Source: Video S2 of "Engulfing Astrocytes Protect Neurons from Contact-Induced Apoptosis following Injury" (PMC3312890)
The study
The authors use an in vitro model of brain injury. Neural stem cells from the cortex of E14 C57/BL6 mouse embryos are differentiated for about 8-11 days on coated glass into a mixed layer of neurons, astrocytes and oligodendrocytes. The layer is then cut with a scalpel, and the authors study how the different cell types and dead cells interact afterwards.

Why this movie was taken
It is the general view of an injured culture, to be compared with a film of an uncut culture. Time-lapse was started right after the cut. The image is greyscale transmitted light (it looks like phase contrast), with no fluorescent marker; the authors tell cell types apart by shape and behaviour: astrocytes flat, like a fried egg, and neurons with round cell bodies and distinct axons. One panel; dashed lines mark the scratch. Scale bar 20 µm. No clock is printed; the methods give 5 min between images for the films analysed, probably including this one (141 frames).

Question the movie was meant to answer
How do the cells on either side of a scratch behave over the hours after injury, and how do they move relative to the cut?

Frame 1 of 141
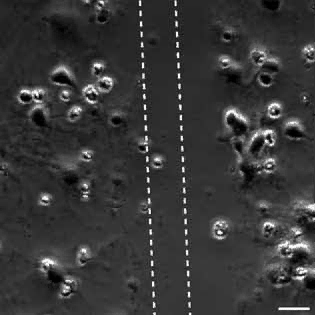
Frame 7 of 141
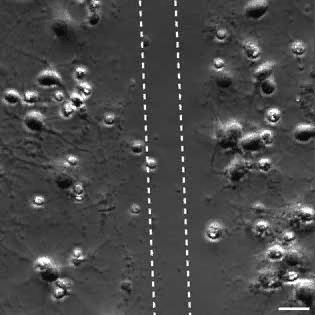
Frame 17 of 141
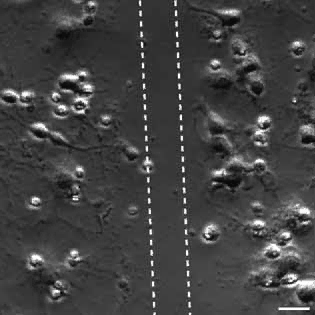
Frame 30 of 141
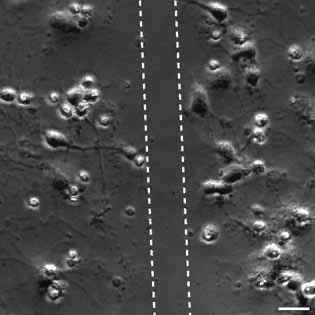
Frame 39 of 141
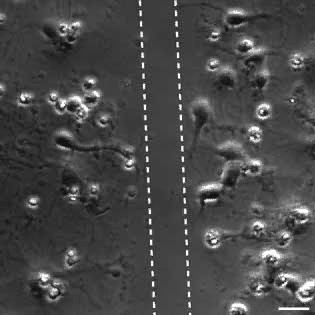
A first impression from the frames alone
One broad, stationary, astrocyte-like cell persists beside the cut while neurons repeatedly pass over or around it. A soft-edged dark cell, fan-shaped around frames 73-81, can be followed in nearly every sheet at almost the same place. Mobile neuron-like cells overlap or touch it near frames 65-69, 84-85, 101-105, 121 and 132-141, then leave. Its broad, blurred form suggests a flat, well-spread glial cell, but there is no marker. If so, part of the apparent wound-edge track could be the surface or margin of a resident astrocyte, giving a glial explanation separate from the scraped boundary. It also suggests that a spread cell beside the cut need not migrate into it over this period.

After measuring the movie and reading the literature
An astrocyte-like cell stays beside the cut
One blurred, flat-looking cell stays about 20-28 µm from the cut for the whole film, creeping only slowly, while fast neuron-like cells pass it, which is how the paper already describes astrocytes and neurons in this culture.

Two tests that would settle this were not possible: a cell-type stain and a membrane label. What follows concerns one cell in one film.

A soft, dark, poorly outlined cell lies beside a small bright corpse just right of the cut. Full-rate strips let it be followed in 141 of 141 frames with no visible exchange of cells, although a neuron overlaps or touches it in a few, and frame 103 fails the darkness test. It is not perfectly still. It stays nearly in place to about frame 100, then creeps about 15 µm, and its distance from the cut falls from about 28 to 20 µm without entering. A fixed debris spot moved 1.3 µm, so this is not drift.

Neuron-like cells behave differently. Two read by hand moved about 41 µm in six frames and about 25 µm in two. One compared neuron had two to three times the cell's edge gradient. All five listed contact episodes are seen; most neurons skirt the rim, and in four of five they leave before the film ends.

Astrocyte identity is likely but inferred. The cell resembles the labelled astrocyte in Video S1, which itself shifted about 12 µm after drift correction. The authors' rule uses non-migration to recognise astrocytes, so the argument is partly circular. A progenitor or other glial cell remains possible.

The idea that neurons follow this cell's margin is untested. Edge activity continues lower down, away from the cell body, which speaks against a need for it. Yet activity is densest beside and just below the cell, weak above it, and nearly absent along the upper left edge. So the cut edge alone does not bring traffic, and I withdraw my first statement that activity is equally strong elsewhere. Neuron density was not controlled and thin lamellae are invisible. Removal of the laminin coating is a simple reason why nothing crosses, also inferred.

The main behaviour is in the source paper: astrocytes moved their filaments but did not migrate, unlike neurons, which travelled on top of them, citing this movie. Fig 5 shows a neuron passing over an astrocyte, and Fig 1C shows GFAP-positive astrocytes up to the cut. In confluent astrocyte cultures, wound-edge cells do extend into wide scratches, so this one cell's failure to enter should not be generalised. What is left beyond the paper is a small late creep and an untested guidance idea.

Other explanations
1. Another flat, slow cell (progenitor or oligodendrocyte-lineage): about 15%. For: no marker; reshaping at frames 82-86 and 110; nestin is shared by astrocytes and immature neurons and nestin-positive cells hold corpses. Against: S1 likeness. 2. Out-of-focus or rounded immobile neuron: about 4%. Against: adjacent corpse and neurons sharp in the same frames, no bright rim. For: blur, and thin processes at frames 104-112. 3. Successive cells: about 1%; no exchange seen, though frames 68 and 103 are faint or overlapped. 4. Drift or splices: rejected after frame 31. 5. For the edge track: scraped coating, chance neuron density, or glial margin; the movie does not separate them.

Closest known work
Nearest: PMC3312890, the source (passages opened): same movie and same statement about non-migrating astrocytes and neurons passing over them. Left as new: only the late creep of about 15 µm in this one cell, and the untested margin-guidance idea. PMC5869003 (passages opened): wound-edge astrocytes in confluent pure cultures extend protrusions perpendicular to a roughly 300 µm scratch by 8 h; differs in culture and wound, and this cell did not enter. PMC4820452 (passages opened): review of astrocyte factors and glial tubes supporting neuroblast migration; same general idea of glia as substrate, no scratch edge.

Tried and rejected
Drift as cause of stillness or creep (rejected after frame 31). Replacement by other cells (none seen). Whole-field defocus at frame 68 (focus normal). Automatic neuron tracks (failed; two read by hand). My earlier statement that edge activity is just as strong away from the cell: withdrawn after finer rows. Label positions in S4 and S5 as a motion measure (colour matches mixed, not used); S1 only, with drift removed. Left-top flat cell track (not trusted).

